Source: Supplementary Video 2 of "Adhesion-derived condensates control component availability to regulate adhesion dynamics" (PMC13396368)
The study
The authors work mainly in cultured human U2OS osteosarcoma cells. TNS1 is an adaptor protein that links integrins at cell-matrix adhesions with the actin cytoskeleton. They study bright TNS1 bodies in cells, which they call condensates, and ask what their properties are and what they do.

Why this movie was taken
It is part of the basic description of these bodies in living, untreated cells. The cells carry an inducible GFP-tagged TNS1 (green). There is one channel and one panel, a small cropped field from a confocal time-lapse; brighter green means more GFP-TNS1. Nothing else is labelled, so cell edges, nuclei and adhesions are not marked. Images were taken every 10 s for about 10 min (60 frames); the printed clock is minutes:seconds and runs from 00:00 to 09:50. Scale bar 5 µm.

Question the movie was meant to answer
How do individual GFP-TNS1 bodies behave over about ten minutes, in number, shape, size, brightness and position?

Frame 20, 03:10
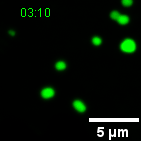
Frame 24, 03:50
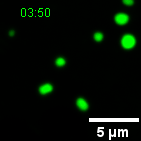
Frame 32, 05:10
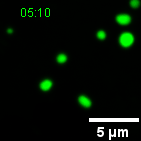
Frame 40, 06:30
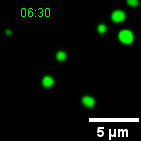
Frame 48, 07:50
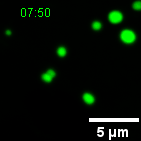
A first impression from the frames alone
The body that splits was already waisted along the same axis minutes earlier, so it may be a two-part body that turned on end and back rather than one droplet pulled apart. Seen: at about 03:30 to 05:00 the body is elongated and slightly waisted. From about 05:50 to 07:10 it becomes compact with a smaller cross-section, at 07:20 to 07:50 a second lobe appears, and by 08:30 to 08:40 the two parts are separate. The later separation axis is roughly the axis of the earlier waist. Inference: a dumbbell, or two touching but unmixed droplets, that tips toward the optical axis would look small, round and bright, then reopen as two overlapping lobes. This would explain both the apparent quarter loss of cross-section before splitting and the near-constant total signal, because both parts could lie within the depth of one optical section throughout. The notes used constant signal as evidence against a hidden neighbour, but it does not exclude a stacked pair. Either reading is interesting: slow fission with a long-lived waist, or condensates that stay in contact for minutes without coalescing while another pair merges within tens of seconds.

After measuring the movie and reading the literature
A stretched droplet rounds up, then splits
In one movie, one bright tensin droplet stretches, becomes round and about a minute later opens into two; its shape changes fit a droplet that rounded up better than a rigid pair that turned on end and back, but without depth images neither can be proved.

No depth or mixing data exist for this body, so the decisive test, whether it was one droplet before it split, cannot be run. What follows rests on one splitting body in one movie.

The sequence is real. The lower-left TNS1 body is stretched at 03:30-05:00, round at 06:20-06:50, shows a shoulder by 07:10-07:30 and is two bodies by 08:30. The waist is not seen: the outline is as convex as in round frames, although the measure catches the later neck. A shallow waist under the blur remains possible. The early and late axes are roughly alike, but the axis swings past horizontal and is lost between them.

A rigid body turned on end should stay about as narrow as its short side. Instead the short side widened by 0.9-1.0 px, near the 1.1 px expected if a droplet of fixed volume rounds up. Two droplets known to round after fusion also widened. The total signal stayed flat through the split, whereas an end-on pair that opens should gain. All 4 clear persistent contacts between other bodies fused.

Several measurements point the other way. Area and signal dropped 8-9% as the body rounded, while the known-rounding droplets lost almost none. The area gain on opening exceeds my single-sphere model. The unsplit neighbour widened less than predicted, so the short-axis test is imperfect. Two-blob fits are better in some stretched frames. Another slope test failed on its own controls and was dropped.

While opening, the body is a bright disc with a dimmer crescent. This suggested parts at different depths, but touching pairs in Video 1 give the same offset, and the neighbour shows it in 2 of 60 frames without splitting. Depth is therefore only possible. Stretching is no warning of fission either: the neighbour was strongly stretched in 40 of 60 frames and stayed whole.

I favour one droplet that rounded and then divided (about 60%), over a lasting pair that tilts and deforms (20%) or chance overlap (10%), which Video 4 shows can mimic a split. What pulls the body apart is untested.

The paper reports this event as splitting and prints the stretched, compact and divided stages. Fission of membraneless bodies is known, for instance at ER contacts. What is left is a caution and a cheap test: a fast z-stack or half-body photoconversion.

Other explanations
A. A lasting two-part body that turns on end and back (the reader's idea), about 20%. For: roughly similar axes; unequal lobes at 46-48 with later reversal of which is brighter; area rise on opening; the 8-9% loss on compaction; lobes flattened across the separation axis, so two discs end-on could look round. Against: no resolved waist, short-axis growth, flat signal, axis not held, 4 of 4 persistent contacts fused. A rigid turn is disfavoured; a pair that deforms as it tilts is not excluded.

B. Two bodies that overlapped only in projection, about 10%. For: Video 4 frames 10-50 shows a sharp and a blurred body that part. Against: no second body is seen to approach in the main movie, and signal is conserved.

C. Artefact (focus, drift, clipping, splice) as the whole cause, under 5%. Frame-to-frame change is even and other bodies persist. Clipping does hide the core.

D. Elongation as a precursor of fission: contradicted by the only other body tested. The lower-right neighbour exceeded aspect ratio 1.35 in 40 of 60 frames (maximum 1.68) and was one object at the end.

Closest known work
PMC13396368 (source; opened): the same event, reported as fission; no geometric test. PMC10088059 (passages opened): nearest independent result, P-bodies and stress granules divide where ER tubules cross; same kind of event, different body, ER labelled. PMC12201949 (passages opened): p130Cas adhesion-derived condensates, fusion and fission stated. PMC12637021 (passages opened): tensin3 condensates, release from adhesions and fusion; fission not seen in the passages returned. PMC8514506 (opening part read): droplets fuse and relax to spheres in vitro. PMC11788481 (abstract only): simulated droplets that arrest without coalescing. Left as new: only the shape measurement and the caution that one clipped channel cannot settle fission; no new biology.

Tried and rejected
Width-profile neck depth: noisy and blind on the known frame-48 neck; replaced by solidity. Two-blob against one-ellipse fits: two blobs fit frames 24 and 28-31 better (rms about 4 against 6-7), which leans to the reader's side, but they also help at frame 9, a nearly round frame, so not decisive. Lobe values at 44-47 are degenerate. Peak brightness: clipped. Detrended axis slopes: failed their positive controls. Core-offset as proof of depth: withdrawn, because it also occurs in ordinary merging pairs and twice in the neighbour. A one-frame two-lobed look of a small fast body in Video 1 frame 9 was not counted as a contact. Video 4 search: six records, two sites inspected, no clear fission. Simulations use assumed axial blur of 0.25-0.6 um and are only a guide.

